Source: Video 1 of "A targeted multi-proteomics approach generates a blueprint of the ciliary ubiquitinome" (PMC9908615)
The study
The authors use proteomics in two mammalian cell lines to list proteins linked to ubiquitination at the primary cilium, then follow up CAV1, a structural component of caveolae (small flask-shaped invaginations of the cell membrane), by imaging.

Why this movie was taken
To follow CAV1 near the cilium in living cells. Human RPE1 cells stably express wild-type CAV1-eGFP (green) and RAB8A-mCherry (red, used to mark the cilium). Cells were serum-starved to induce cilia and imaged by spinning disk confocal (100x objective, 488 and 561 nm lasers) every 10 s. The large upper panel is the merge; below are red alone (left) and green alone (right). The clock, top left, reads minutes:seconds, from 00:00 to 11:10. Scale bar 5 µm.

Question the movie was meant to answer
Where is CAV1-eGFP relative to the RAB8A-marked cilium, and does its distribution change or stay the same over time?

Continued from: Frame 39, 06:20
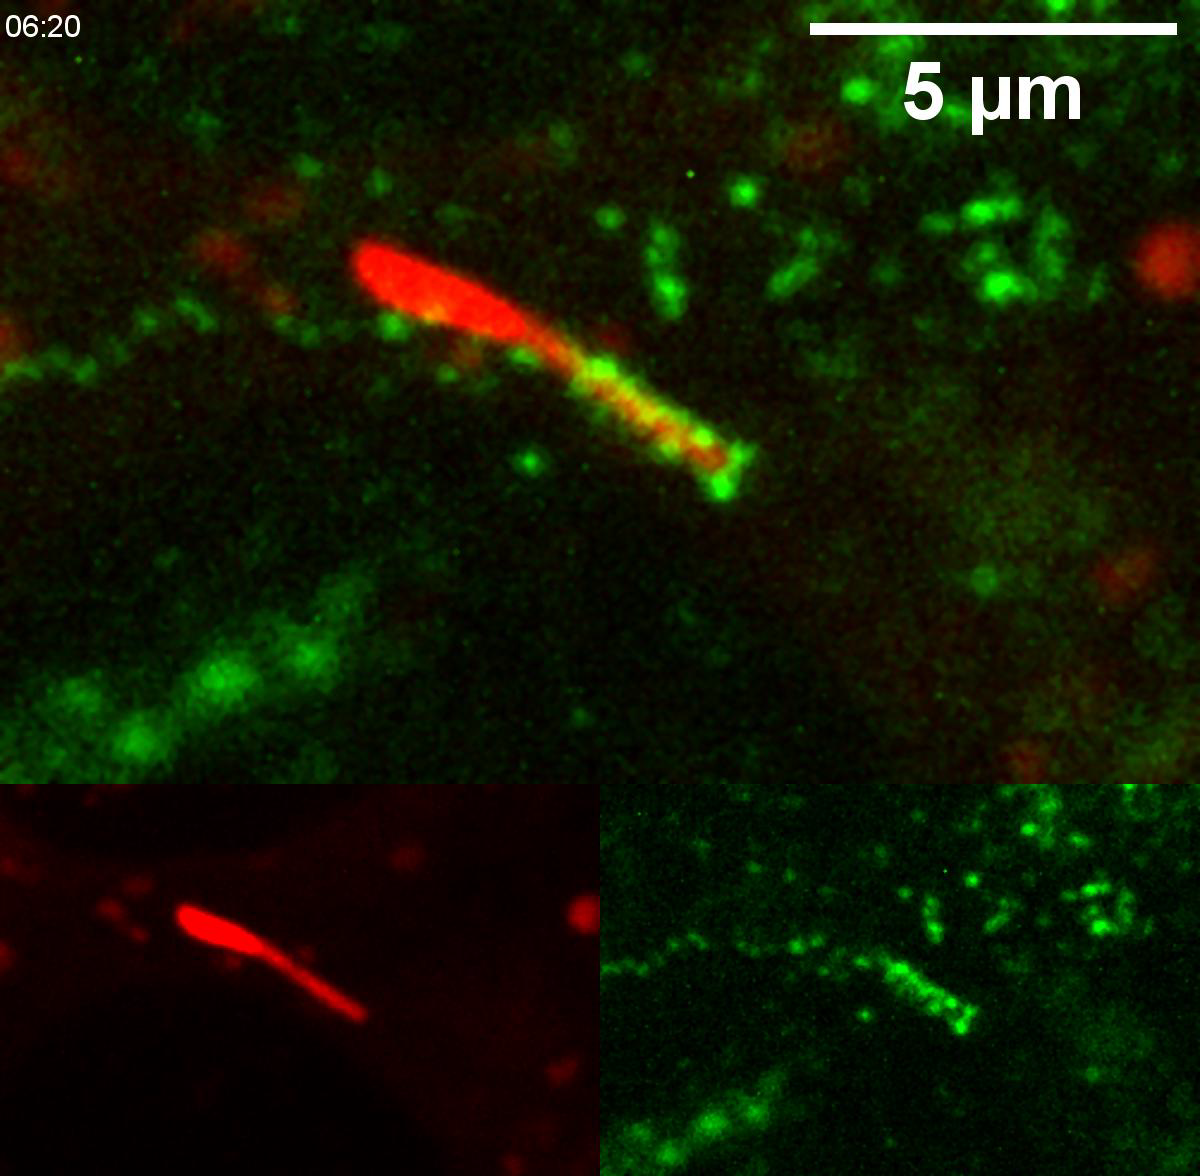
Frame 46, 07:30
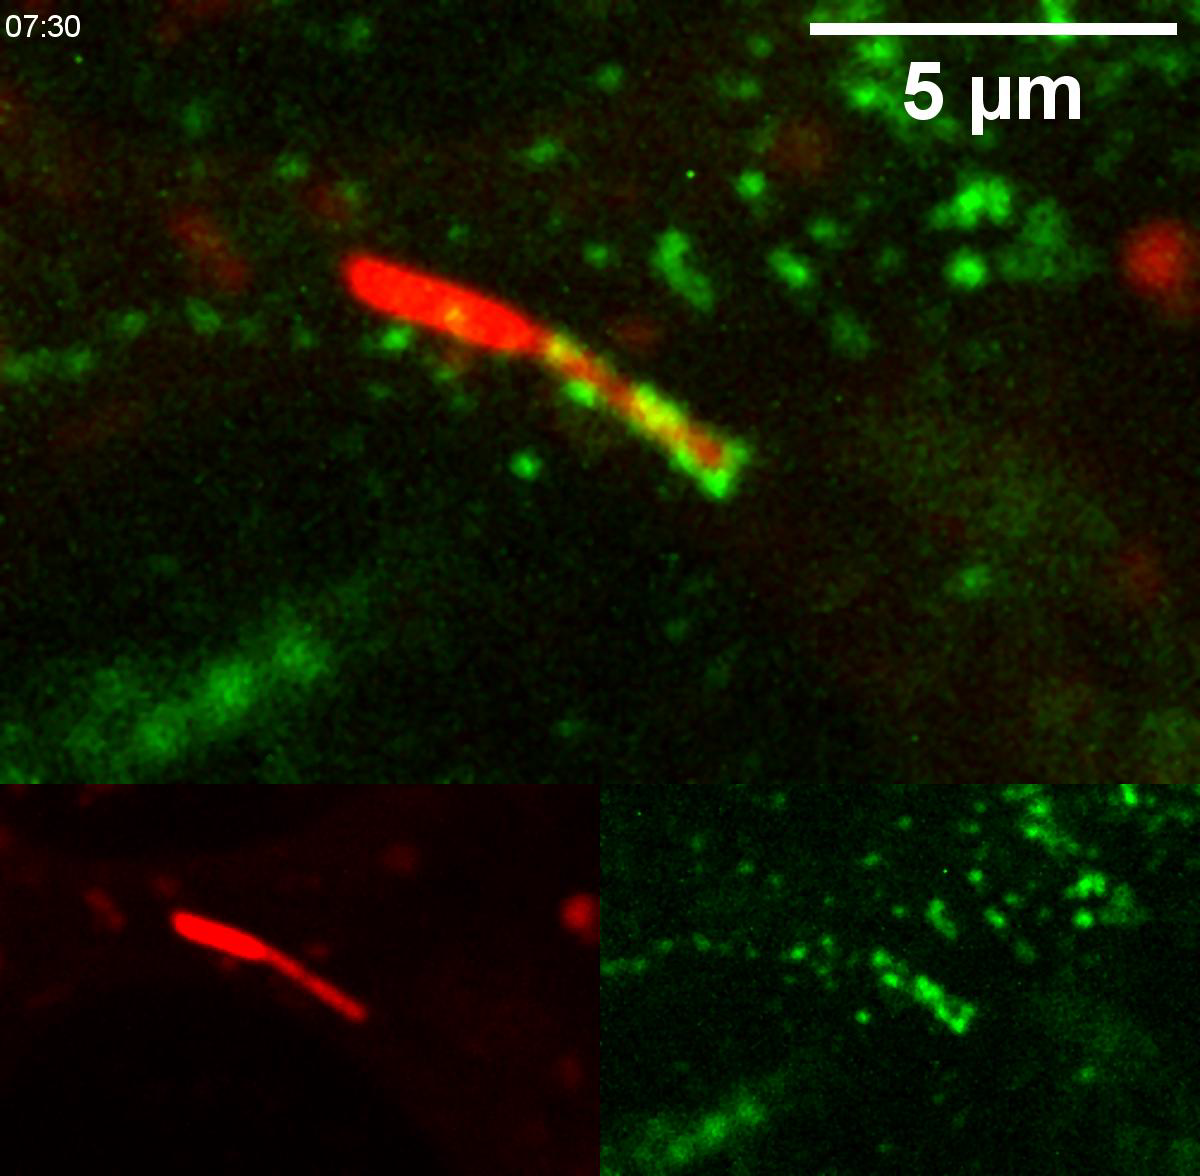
The cilium reverses the taper I described at 06:20, restoring an almost cylindrical RAB8A-rich segment with a sharp neck. The neck begins to sharpen by about 06:40, and by 07:30 the wide segment is even and blunt, while the tip swings about 0.2 µm and the shaft bends at the neck. The base holds still, so a held pocket with a freer tip remains likely. Membrane or fluid has probably flowed back within the cilium, although the bending may sharpen the edge.

The CAV1 sheath loosens and lengthens tipward from about 2.6 to 3 µm. A bead separates near the neck by 06:40, gaps widen by 07:10, and at 07:30 beads reach the neck while stronger CAV1 stays near the persistent basal hook. The coat probably redistributes existing CAV1 assemblies rather than assembling anew.

Nearby, a CAV1 row splits into two puncta by 07:00, then rejoins as one curved cluster, suggesting reversible association. The larger, distant CAV1 assemblies blur in place, so a slight depth shift may contribute.

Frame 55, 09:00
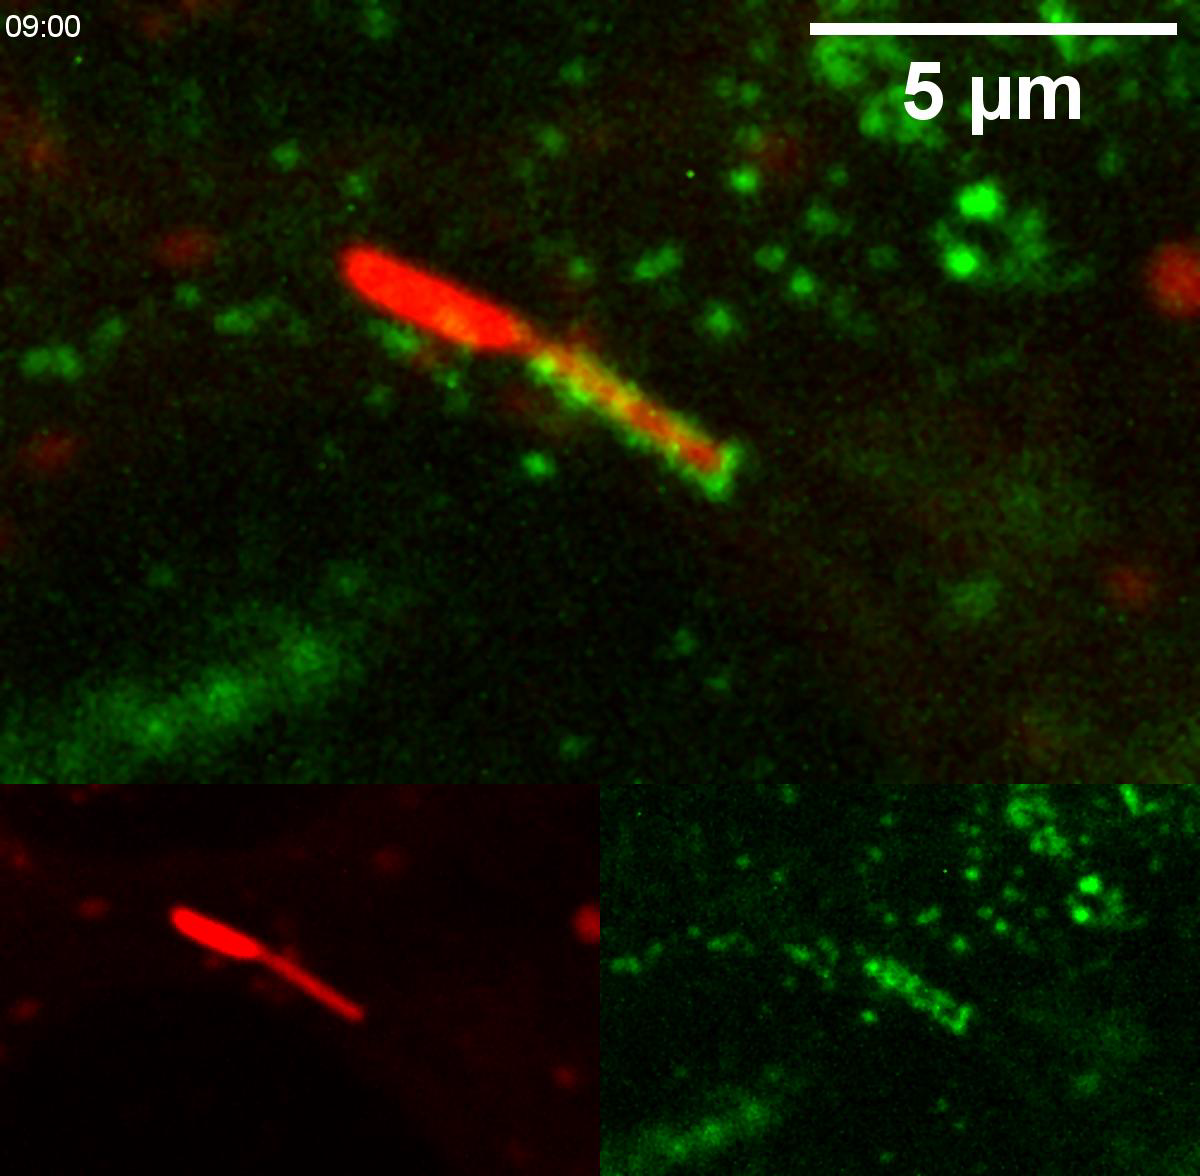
The cilium straightens while its RAB8A-rich bulge stays almost where it was, which again separates bending from bulge movement. The bend at the neck persists at 08:00 and is mostly lost by about 08:40. The wide segment keeps its length throughout; its neck ends only about 0.1 µm closer to the tip, little more than the scatter between frames. After the switches and slow shifts earlier, the membrane therefore rests in its tipward position for about 90 s, so the bulge does not move at a steady rhythm. The freer distal part has probably been deflected and then released, with membrane and fluid inside it undisturbed.

The CAV1 sheath stays about 3 µm long and keeps its basal hook as its coarse beads even out. Closer tracks form by 08:00, a bead strengthens near the neck at 08:30–08:40, and by 09:00 two finer tracks line most of the slender shaft. CAV1 probably redistributes within a lasting coat; the dimmer signal could reflect slight defocus or bleaching rather than loss.

Nearby, the curved CAV1 cluster splits by 08:00 into two puncta that stay about 1 µm apart, so this separation outlasts the earlier brief one. These assemblies are more mobile than the anchored sheath.

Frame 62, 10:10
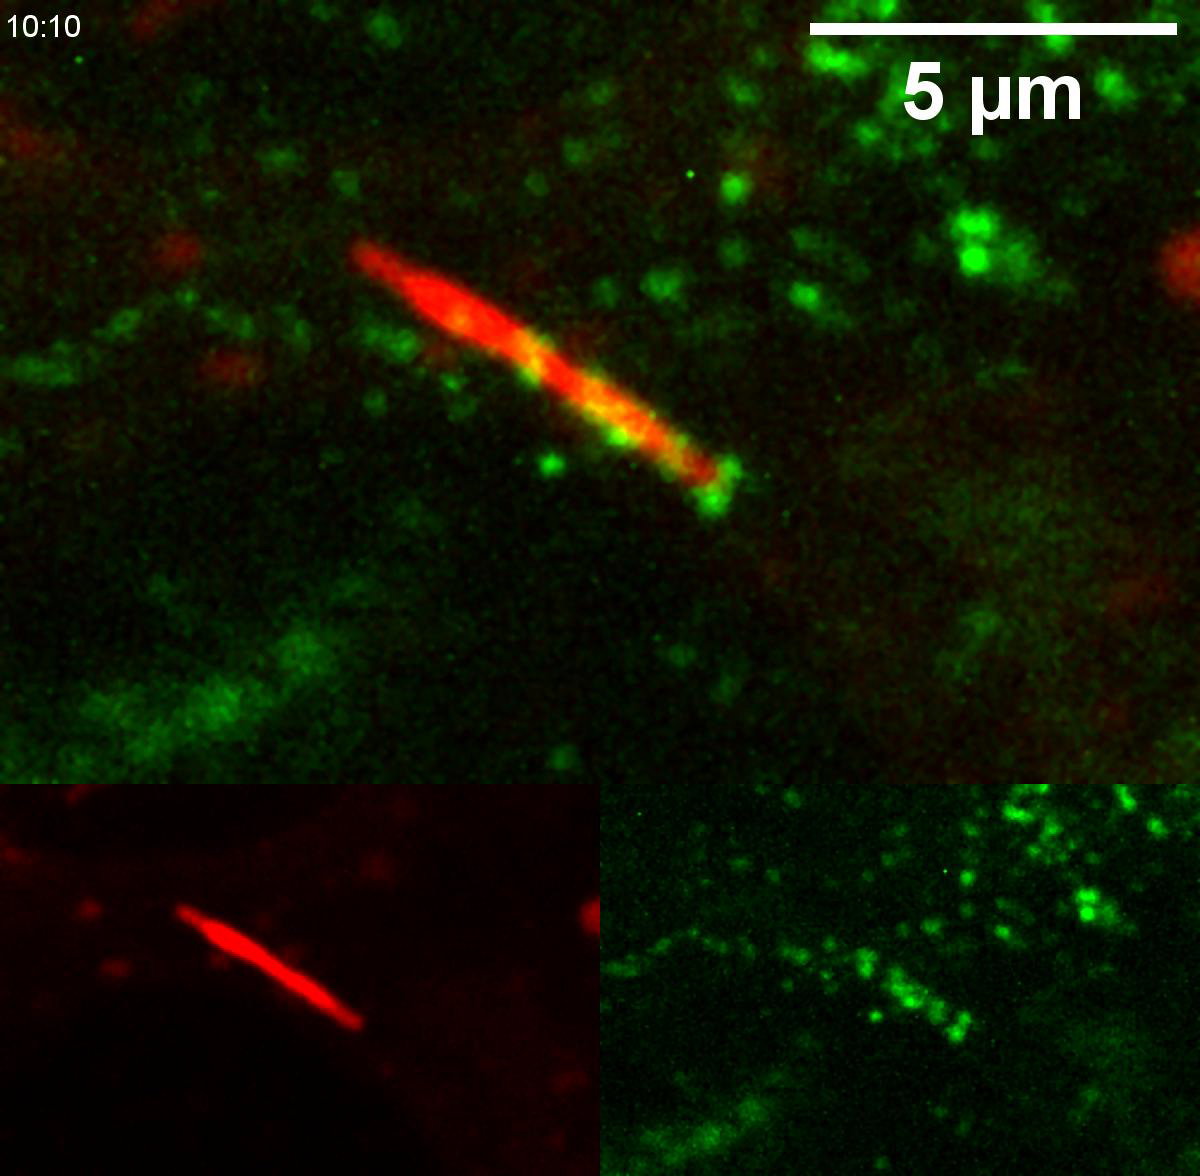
The cilium throws its RAB8A-rich bulge toward the presumed base twice, switching between the two shapes seen earlier. By 09:20 the tip has thinned and RAB8A thickens inside the CAV1 sheath; 10 s later the tip is blunt again, by 09:40 the slender shaft is back, and by 10:10 the bulge has moved baseward again. Each baseward switch occurs within 10 s with both ends nearly fixed. RAB8A summed along the cilium stays within about 3%, whereas the focus excursion at 04:10 cost more than a quarter, and the emptied tip remains visible as a thin, even shaft. This favours membrane or fluid shifting inside the cilium over tilt out of focus.

Between those switches the whole cilium turns by about 4° from 09:30 to 09:50, its base and tip swinging about 0.25 µm in opposite directions. The CAV1 hook goes with the base, so the coat is attached to the cilium rather than fixed in the cell. The sheath also regroups. A bead appears at the neck by 09:10 and again from 09:50. At 10:10 it remains near there as RAB8A thickens on both sides, leaving separate neck, middle and basal groups. The coat therefore neither travels with the bulge nor blocks it, and probably yields locally.

Two distant CAV1 puncta, beads of the former rosette, draw from about 0.9 to 0.5 µm apart, mainly after 09:40.

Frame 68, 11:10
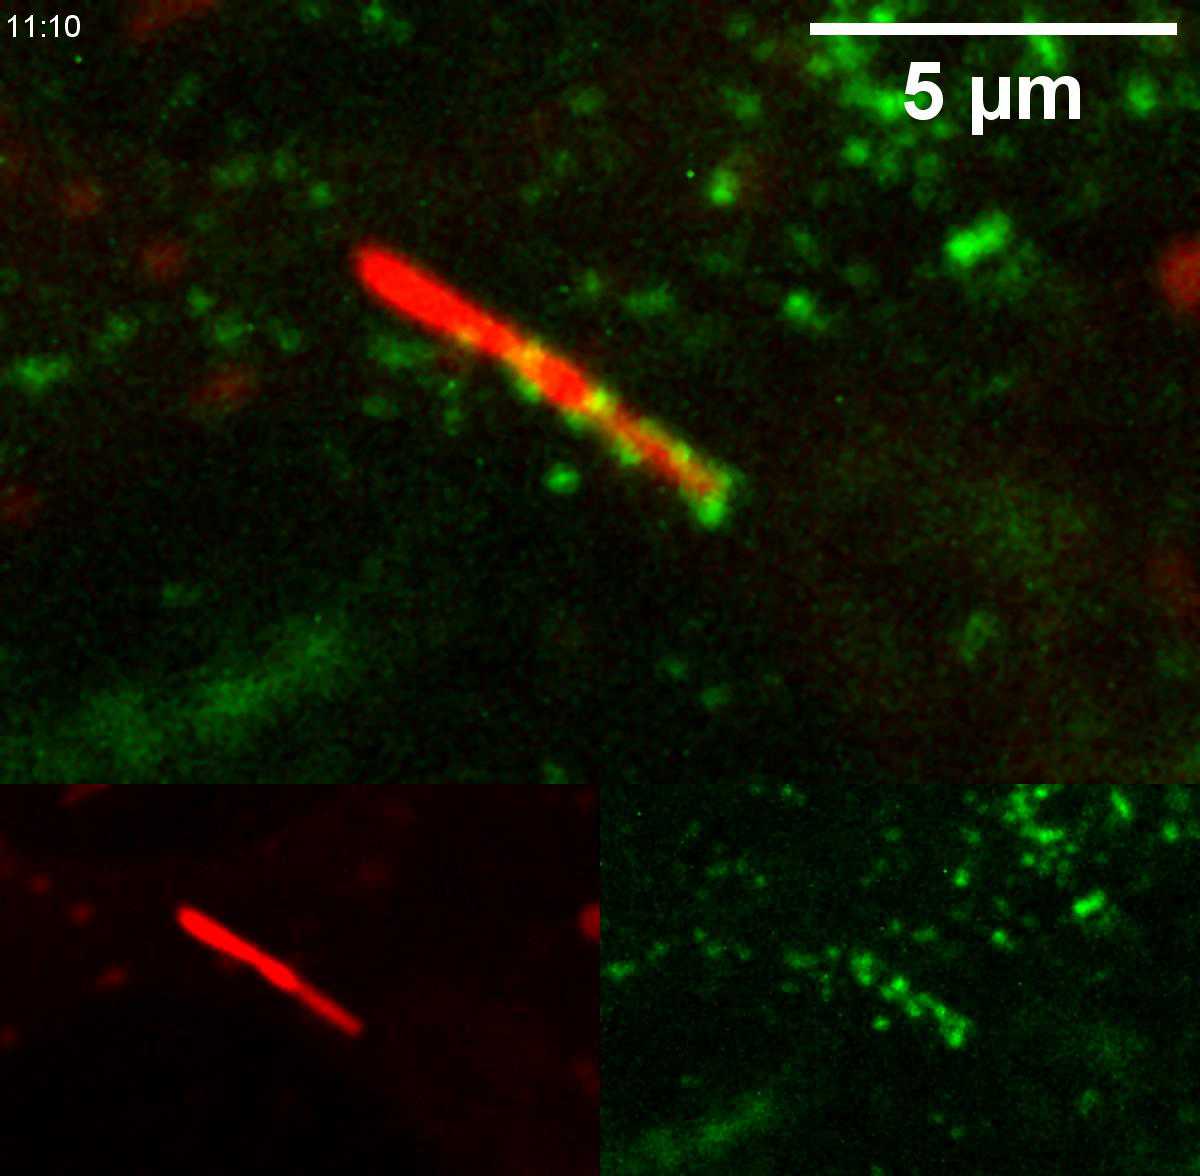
The cilium sends its RAB8A-rich bulge to the presumed base and then back toward the tip, but this time part of it stays behind. By 10:20 the tip is thin and RAB8A is strong right to the basal hook; by 10:40 the tip is blunt and the base has thinned again. A second swelling, about 1 µm long, persists inside the CAV1 sheath and becomes distinct by 11:00, while both ends stay nearly fixed. Membrane or fluid has probably been trapped between two narrow points.

The CAV1 sheath, about 3.4 µm long, breaks from tracks into groups, and by 11:10 CAV1 sits at both narrow points bordering the swelling. This fits local restraint by the pocket, so the coat may impede the bulge more than I suggested at 10:10, although CAV1 could simply gather where the membrane narrows.

Elsewhere, the two distant CAV1 puncta join into one elongated cluster by about 10:50. Over the 11 minutes, CAV1 thus keeps a lasting place around the proximal cilium while its assemblies rearrange locally.

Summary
A serum-starved RPE1 cell keeps a RAB8A-rich primary cilium, about 6 µm long, partly enclosed by a CAV1 sheath. The sheath is probably caveolar membrane lining the ciliary pocket, where plasma membrane folds around the shaft. At 00:00 it is about 2.4 µm long, flanks the thinner RAB8A segment and hooks around the presumed base.

The cilium repeatedly redistributes its RAB8A-rich wide segment. The segment retracts tipward (00:10), spreads baseward (01:20), compacts (02:40), becomes a teardrop (06:20), rests tipward (07:30–09:10), then switches baseward again (09:20, 10:10) and ends with a second swelling (11:10). Some switches take about 10 s, others a minute or more. Moving membrane or fluid is probable: total RAB8A in the cilium hardly changes during the fast switches, although the brightest parts are saturated. The whole cilium also turns by about 13°, with its base and tip shifting 0.6–0.7 µm in opposite directions.

The CAV1 sheath alternates between tracks and beads and reaches about 3.4 µm by the end, while its basal hook persists. Its blurring at 04:10 is probably a focus shift, since the arrangement returns at 04:20. Elsewhere, CAV1 clusters associate and separate.

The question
CAV1-eGFP lies along and around one part of the RAB8A-marked cilium, probably the proximal part, and caps its end. This place relative to the cilium stays the same from 00:00 to 11:10, even as the cilium turns, so the sheath moves with it. The distribution within the sheath changes: two tracks at 02:40, closer beads at 06:20, separate groups at 11:10. The movie answers clearly for general position and persistence in this one cilium. It answers only partly for the details. No marker identifies the base or pocket, although other work in RPE1 cells places CAV1 at the transition zone (PMC5290278). Single optical sections cannot separate ciliary from surrounding membrane, and focus shifts and steady dimming limit readings of loss or recruitment. A lasting pattern also does not show that individual CAV1 molecules stay; they may exchange. In the companion movie with ARL13B marking the cilium, CAV1 also flanks the shaft and caps one end throughout, which supports a stable arrangement.

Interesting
First, the RAB8A-rich segment changes shape within seconds while both ends stay nearly fixed. Ciliary membrane may hold slack or respond to pressure. I am fairly confident that material moves along the shaft, but not of the cause. RAB8A overexpression could itself widen the membrane, yet the RAB8A-marked cilium in the companion movie with lysine-less CAV1 shows no such bulge in the frames sampled, so the marker alone is not enough. Fast 3D imaging with an independent membrane dye and an axoneme marker, at low RAB8A expression, would test this.

Second, CAV1 borders both narrow points at 11:10, yet a CAV1-poor stretch was thin at 00:40. The sheath may restrain swelling, or CAV1 may gather where membrane narrows; my confidence is low. Bulge movement could be compared after CAV1 or cavin-1 depletion, with EHD1 or electron microscopy marking the pocket.

Third, a beaded CAV1 string meets the cilium close to the presumed tip at 00:00. Later the tip swings clear while the string's end stays beside the wide segment (09:00, 11:10), so the string probably belongs to neighbouring membrane rather than to the tip. It could mark a membrane fold or a trafficking route. In other RPE1 work, membrane tubules carrying PACSIN2, EHD1 and RAB8A extend from the ciliary pocket (PMC6347608), but this string carries little visible RAB8A. The string is clear, but its function is a guess. Correlative electron microscopy and cavin-1 or microtubule labelling could identify it.

